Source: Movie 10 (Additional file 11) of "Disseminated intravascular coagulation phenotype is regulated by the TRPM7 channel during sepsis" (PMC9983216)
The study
The authors ask whether TRPM7, an ion channel permeable to calcium and other divalent cations, takes part in what bacterial endotoxin (LPS) does to blood vessels and clotting, using cultured endothelial cells, mice, zebrafish, rats and patient samples.

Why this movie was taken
It belongs to a set of four with saline or endotoxin, each with or without the non-selective TRPM7 inhibitor FTY-720. This is the endotoxin condition without inhibitor. A Tg(fli1:eGFP)y1 larva was injected in the heart at 4 days post fertilization with 20 nL containing 100 ng LPS. Endothelial cells and platelets (thrombocytes) are both green. Methods describe confocal imaging at 5 days, about 24 h after injection, of the caudal vein segment above the midgut, one image every 2 s for 60 s; this file has 27 frames and no printed clock. Single green panel; no scale bar or labels in the frames shown.

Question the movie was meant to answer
How do fluorescent platelets move through this stretch of caudal vein after endotoxin injection, and how many pass during the recording?

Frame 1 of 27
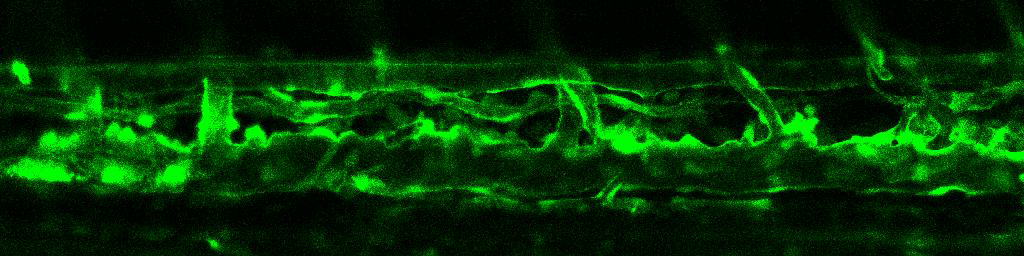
This is the trunk vasculature of a 5-day larva, about a day after LPS entered its circulation. Endothelial cells line every vessel, and fli1:eGFP fills their cytoplasm, so walls appear as thin outlines around dark, plasma-filled lumens. Intersegmental vessels rise between the muscle blocks and join the axial vessels, where a network of channels lies above a broader, scalloped-walled compartment. I can't assign artery and vein with certainty from one frame. Unlabelled red cells are invisible, so flow can be read only from GFP-positive thrombocytes, the nucleated fish counterparts of platelets.

Resting endothelium normally keeps thrombocytes from sticking. In other systems, endotoxin makes it adhesive and procoagulant, through adhesion molecules, von Willebrand factor and tissue factor. The study asks whether TRPM7, perhaps by admitting calcium, contributes; with no inhibitor here, any such response is left intact.

The vessel walls are continuous and several lumens look open, including the nearly empty one in the close-up. Bright, rounded bodies crowd the scalloped wall, especially at one end of the segment. They may be adherent thrombocytes, but thick endothelial cell bodies or other fli1-positive cells would look similar. Whether they stay put or travel will help separate these, and passing cells will show whether blood is moving.

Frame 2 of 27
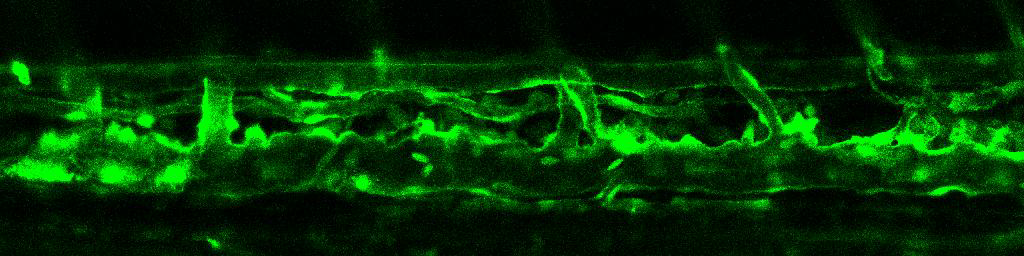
Blood is moving through the broad compartment. Four compact, GFP-positive cells now lie free in its lumen, two of them close together, in places that were empty one frame (about 2 s) earlier. Flow must have carried them in, since a cell crawling along the wall would barely shift in that time. They are probably thrombocytes, which are known to carry GFP in fli1 reporter fish (PMC3388482). This supports reading the broad compartment as the caudal vein.

A bright cell that sat at the very edge of the segment, at the end opposite the crowded wall bodies, has gone. If it is one of the four, it travelled at least two intersegmental-vessel intervals toward the crowded end in one step, a first hint of direction.

The large bright bodies along the scalloped and ventral walls stayed in place, which fits endothelial cell bodies or firmly attached cells. Two slender bodies beside the rounded ventral-wall body did disappear, so they were probably passing, although the wall also shifted slightly. A day after LPS, then, this segment has an open lumen carrying cells. The close pair may be touching or may simply be passing together; only joint movement would tell.

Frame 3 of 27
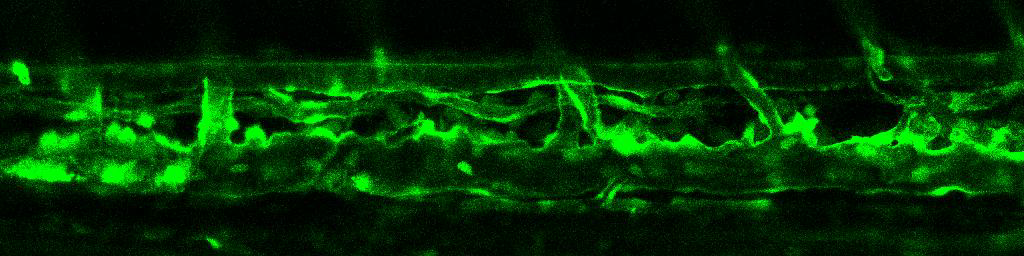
Flow has cleared the vein of all four free cells seen about 2 s ago and brought five into new places. None kept its position, so none was firmly attached to the endothelium there. One bright cell lies in mid-lumen and four dimmer ones are spread along the vein, one of them among the bright bodies at the crowded end. In fli1:GFP fish, dimmer thrombocytes are the younger ones and brighter ones more mature (PMC8942222), but depth in the optical section would also dim a cell.

The three cells nearest the crowded end have nearly the spacing of the earlier pair and its two neighbours. If they are the same cells, the group moved toward that end by a little under two intersegmental intervals in 2 s, and the other two are new arrivals.

The close pair is no longer recognisable as two cells, so lasting aggregation isn't supported; it could have overlapped or lost one member from the section. The wall bodies held still again. If LPS has made this endothelium adhesive, it isn't capturing every passing cell.

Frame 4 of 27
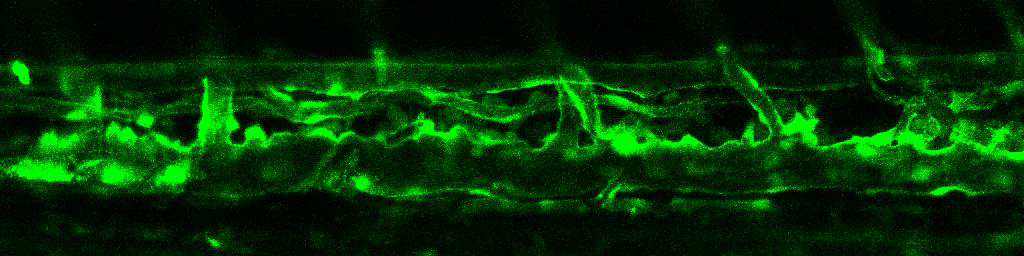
The vein's circulation has emptied most of the lumen: all five cells seen about 2 s ago have left their places, and one slender GFP-positive cell now lies among the bright bodies at the crowded end. It sits a little over two intersegmental-vessel intervals beyond the bright mid-lumen cell of the previous frame, at nearly the same depth in the lumen. It is probably that cell carried on by flow, at a little over one interval per second, which again points toward the crowded end. Its drawn-out shape fits a cell moving during the scan.

The rounded bright body on the vein's ventral wall, by contrast, kept its place and shape, as did the bodies along the scalloped dorsal wall. Thick endothelial cell bodies bulging into the lumen would do this, and so would thrombocytes held by LPS-activated endothelium; stillness alone can't separate the two.

The free-cell count has gone from four to five to one. That fits sporadic arrival, and an emptier vein doesn't show that flow has stopped, because unlabelled red cells could still be passing unseen.

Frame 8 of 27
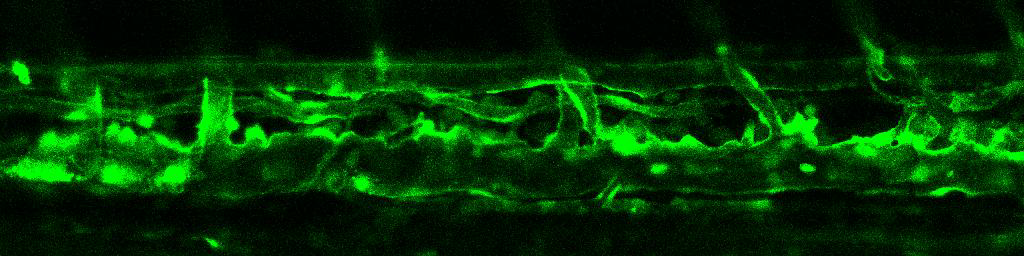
The vein went through a short lull and then delivered three more GFP-positive cells, probably thrombocytes. No distinct free cell showed in its lumen for three successive frames, then two bright, compact cells arrived together within one 2-s step, with a third, much smaller one near the end opposite the crowded wall bodies. The bright two lie clear of both walls, nearly one intersegmental-vessel interval apart, so they aren't an aggregate. The small one may be a cell just grazing the optical section.

The lull need not mean that flow paused. Thrombocytes are sparse among unlabelled red cells, and some probably pass above or below the optical section, so any count here is a minimum.

The bodies along the scalloped wall and ventral wall neither moved nor grew over these 8 s, so no new capture or clot growth is visible. Dim patches within the vein also stayed put, and are probably endothelial cells of its near or far wall, slightly out of focus, rather than circulating cells. Any LPS-driven adhesion before recording remains possible.

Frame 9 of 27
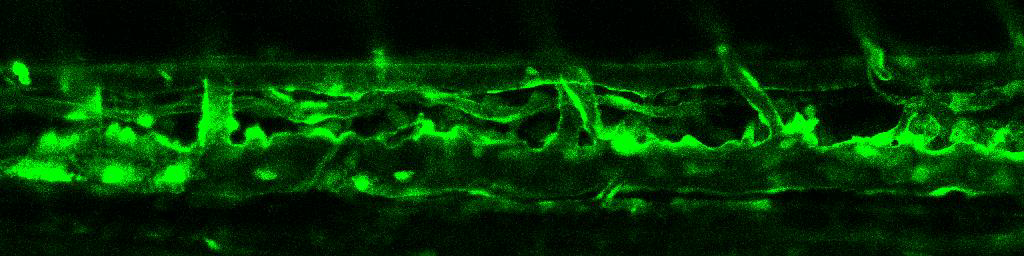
The vein is probably carrying its pair of bright thrombocytes along together, which gives the clearest sign so far of direction and speed. The two cells seen about 2 s ago have left their places, and two of similar size now lie about 2.4 intersegmental-vessel intervals away, toward the end with the most bright wall bodies. Their depth in the lumen and their spacing are nearly unchanged. If they are the same cells, they travel at about 1.2 intervals per second; two fresh arrivals remain possible. Caudal vein blood normally returns toward the heart, so that end would be headward.

About four smaller GFP-positive bodies have also appeared in the dorsalmost channel, probably the dorsal aorta. They all lean the same way, opposite to most of the clearly slanted cells seen in the vein. Cells moving during a line-by-line scan are drawn out along their travel, so this fits arterial flow running tailward. One lies near the aortic wall.

The bodies on the vein's walls didn't change. Both venous cells stayed free and separate, so LPS hasn't visibly caused capture or aggregation during this step.

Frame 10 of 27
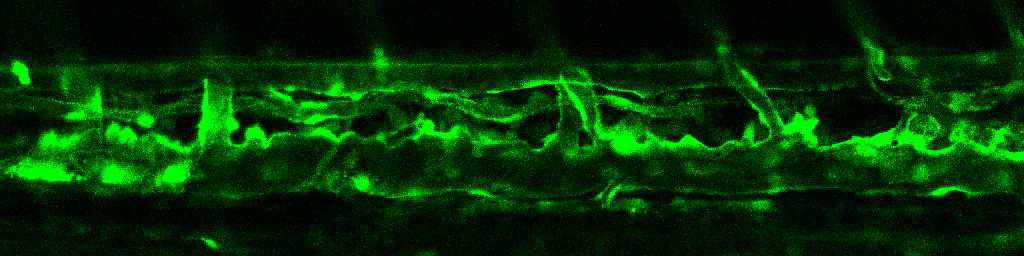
Venous flow has carried off both free GFP-positive cells, probably thrombocytes, within about 2 s, leaving no distinct free cell in the open lumen. This fits the speed suggested earlier: at a little over one intersegmental interval per second, the leading cell would have left at the presumed headward end, and the trailing one would be near the exit, where the bright wall bodies could hide it. Neither is seen leaving, so direction remains probable, not proven.

The trailing cell had lain only about two cell lengths from the rounded body on the ventral wall. That body hasn't grown, so it shows no sign of having recruited the cell. If it is a thrombocyte attached to LPS-activated endothelium, it isn't visibly seeding an aggregate here.

The small bodies in the presumed dorsal aorta have also gone, including the one near its wall. They were therefore probably circulating cells, not attached ones.

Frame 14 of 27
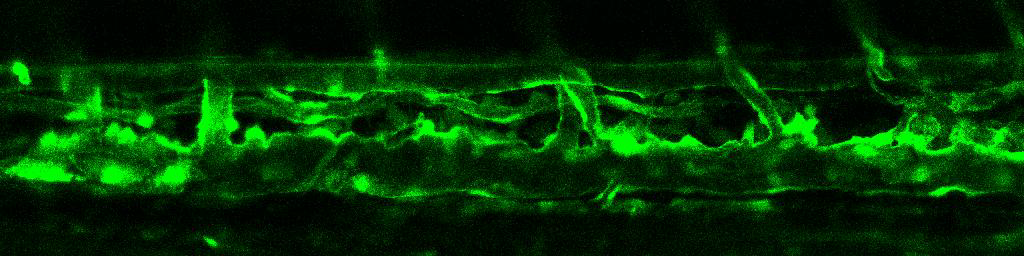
The vein is in another lull: no distinct free thrombocyte shows in its lumen for about 8 s, already longer than the earlier gap. The pause says little about flow itself. Briefly, about 4 s into this interval, three small bodies appeared in the presumed dorsal aorta, two near mid-segment and one toward the tailward end, and all were gone within 2 s. They were probably circulating cells, which would mean blood was still moving, at least on the arterial side. Thrombocytes thus seem to reach the vein in bursts separated by gaps, though cells passing outside the optical section would be missed.

The vein's walls stayed continuous and its lumen open, and the bodies on both walls neither grew nor detached. The rounded, rimmed structure just above the scalloped wall also kept its outline, so it is probably part of the local vessel network rather than a passing cell. With few thrombocytes arriving, this stability is only a weak test of whether LPS has made the endothelium adhesive.

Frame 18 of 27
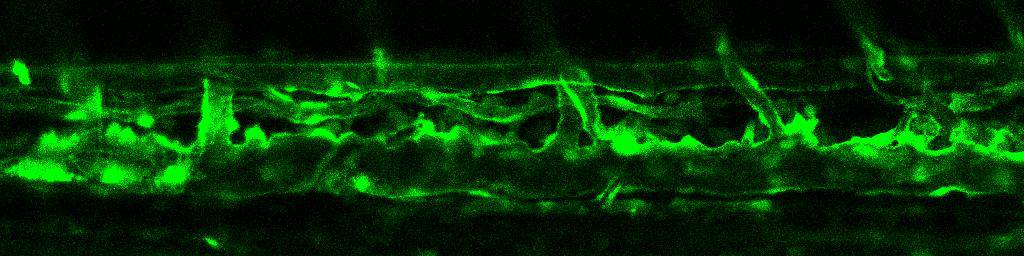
The circulation is still carrying GFP-positive cells past this segment, but only the arterial side shows them clearly. A small body appeared in the presumed dorsal aorta about 2 s into this 8-s interval, and an oval one, probably a thrombocyte, at 4 s; each was gone 2 s later. A slender one now lies beside the aorta's ventral wall, and it is too soon to say whether it is passing or attached.

The vein's lull now approaches 16 s. At the speed suggested earlier, a cell would need roughly 5 s to cross the field and should be caught at least once if it stayed in focus. Either few thrombocytes are returning, they pass outside the optical section, or venous flow has slowed. In sepsis, platelets are consumed by clotting or held elsewhere, but only a comparison with saline larvae could show whether this scarcity reflects LPS.

The wall bodies neither grew nor detached, so no clot is visibly building here.

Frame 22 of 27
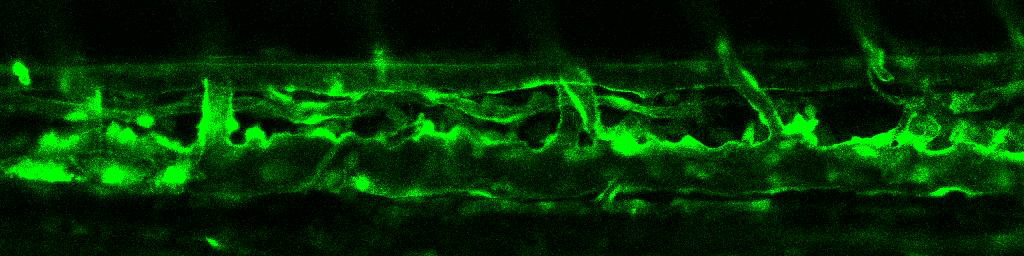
The vein's lull ended after about 16 s with a burst of GFP-positive cells, probably thrombocytes. Four lay free in its lumen 2 s into this interval and about five 2 s later, mostly nearer the headward end. Two of the second group lie just over two intersegmental intervals headward of two in the first, at nearly the same depth, which fits the speed and direction suggested earlier. The burst then tailed off to one small cell at the headward end and, now, one faint one tailward of mid-segment. Allowing for repeats, roughly 7 to 11 cells passed.

Sustained slowing now looks unlikely. At the earlier speed, the most headward of the first group should have been visible upstream beforehand, but it wasn't, so thrombocytes probably drift in and out of the optical section.

The slender cell beside the aortic wall left its place within 2 s and wasn't firmly attached; three more bodies crossed the presumed aorta 4 s later and were gone in the next frame. The fixed wall bodies didn't grow, so even this burst brought no visible lasting capture on the LPS-exposed endothelium.

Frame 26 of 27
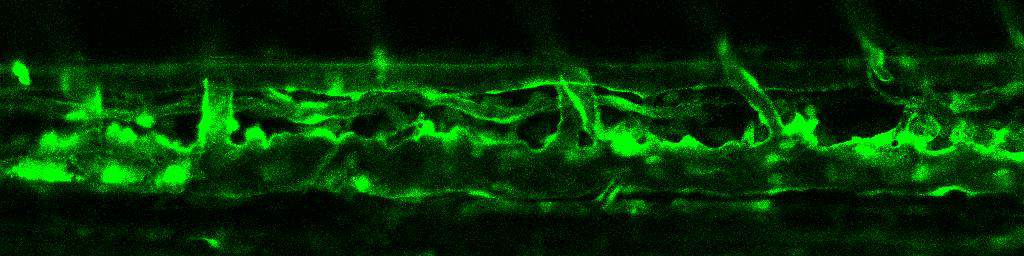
The vein is carrying GFP-positive cells, probably thrombocytes, again after about 2 s with no distinct one. Two lay free in its lumen 4 s into this interval. Two seconds later one cell was near the headward end, about 2.4 intersegmental intervals beyond the brighter of those two, so it was probably that cell carried on. Two others, one small and one slender and slanted, had entered near the tailward end. Three are present now: two just below the scalloped wall and one near the tailward end. Six to eight cells probably account for these sightings.

The two close to the wall weren't there 2 s ago, so they are recent arrivals; whether they are passing or being slowed by the endothelium can't be told from one frame.

Roughly 23 to 36 cells have now been seen in the vein, depending on which sightings were repeats. This is approximate, since some cells probably passed unseen.

The wall bodies and dim patches kept their places, and the vein stayed open. A day after LPS, then, this segment shows transit without visible clot growth. Earlier attachment, thrombocyte loss elsewhere and any role for TRPM7 can't be judged from this larva alone.

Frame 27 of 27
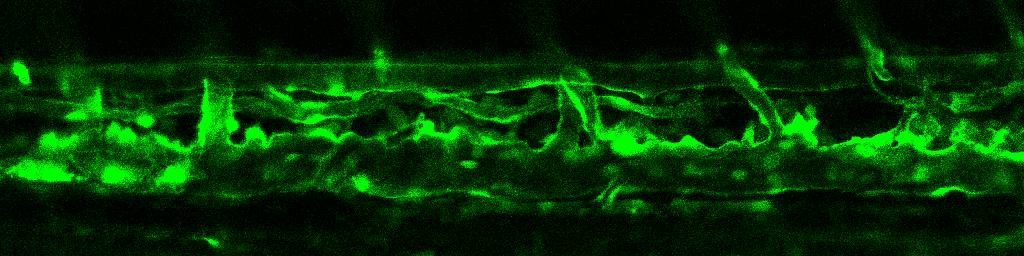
The vein ends the recording in another burst, with five GFP-positive cells, probably thrombocytes, free in its lumen. A bright one and a dim one lie close together near the headward end, the brightest is mid-segment, and two more lie tailward of it. All three cells seen about 2 s ago have left their places, including the two just below the scalloped wall. Even this close to the wall, the endothelium didn't hold them.

Headward travel by roughly two intersegmental intervals could account for three of the five, though individual matches aren't secure; at least two are fresh arrivals. The close pair may be touching or simply passing together, and no later frame can tell. Another cell lies in or beside the presumed aorta near an intersegmental vessel, so both sides of the circulation are still moving cells. The count becomes roughly 25 to 41.

The fixed wall bodies are unchanged. Over the whole recording, this LPS-exposed vein stayed open, with intermittent thrombocyte transit and no visible new capture or clot growth. Whether LPS reduced that traffic, or TRPM7 contributed, can't be decided from this larva alone.

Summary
Endothelial cells line an open caudal vein that carries blood, very probably headward. fli1:eGFP marks both these cells and the compact bodies passing through, probably thrombocytes, which are known to carry GFP in this kind of reporter fish (PMC3388482); unlabelled red cells are invisible. About a day after LPS, transit was intermittent. Four free cells were present at 2 s, five at 4 s and one, at the headward end, at 6 s. Three appeared at 14 s, and the bright two were probably seen again at 16 s about 2.4 intersegmental intervals headward. No distinct venous cell showed from 18 to 34 s. Four were then visible at 36 s and about five at 38 s, with one small or faint cell at 40 and at 42 s. Later frames held two at 46 s, three at 48 and 50 s, and five at 52 s.

Each cell that could be judged left its place within about 2 s, so none was firmly attached. The rounded bodies on both walls stayed fixed without growing. LPS can make endothelium adhesive in other systems, but no new capture, lasting aggregation or clot growth was visible here.

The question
The movie answers this partly. Probable thrombocytes passed through the vein singly and in bursts, mostly clear of the walls, without visible sticking. Frames 1–4, 8–9, 19–20 and 24–25 give the best evidence for headward movement, at roughly 0.9–1.2 intersegmental intervals per second. Cells in the presumed aorta mostly lean the opposite way to the clearly slanted venous cells, as expected if they move tailward during the scan. Frames 10–18 show the lull, frames 19–22 the burst and frames 24–27 the later cells.

I estimate 25–41 cells over about 52 s. Repeat sightings could inflate this and cells outside the optical section lower it, because 2-s sampling prevents secure tracking. In the companion saline larva, free venous cells showed in nearly all of its 14 frames, whereas 13 of the 27 frames here showed no distinct one. That fits scarcer or more uneven traffic after LPS, but it compares one larva with one, over different lengths of recording. Wall movement in the FTY-720 movies prevents a fair count, so any role for TRPM7 stays open.

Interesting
1. Venous cells came in clusters separated by gaps, while probable thrombocytes still appeared in the presumed aorta during the long lull (frames 12, 15, 16 and 18). Temporary retention upstream, chance or optical-section losses could explain this. Confidence in the gap is high and in its cause low. Fast volumetric imaging of both vessels, with labelled red cells, would compare traffic with flow.

2. Fixed bright bodies crowd the scalloped wall, especially headward. They could be endothelial cell bodies, thrombocytes attached before recording or other fli1-positive cells. Fixed rounded bodies also line the vein of the saline larva, so such bodies need not be a response to LPS. I'm confident they are stationary, not of their identity. A cd41:GFP line crossed to a red endothelial reporter, imaged before and after LPS or saline, would help separate these.

3. Two cells just below the scalloped wall at 50 s had left their places by 52 s. They may have been passing close to endothelium that was no longer, or never, strongly adhesive there. Confidence is moderate that they weren't held. Imaging at many frames per second from the first hours after LPS would reveal brief tethering or an earlier adhesive phase.

4. Passing cells differed in brightness. In fli1:GFP fish, dimmer thrombocytes are young and brighter ones mature (PMC8942222), so both may be circulating here, but depth in the section would look the same. Confidence is low; volumetric imaging with a maturation marker would test it.

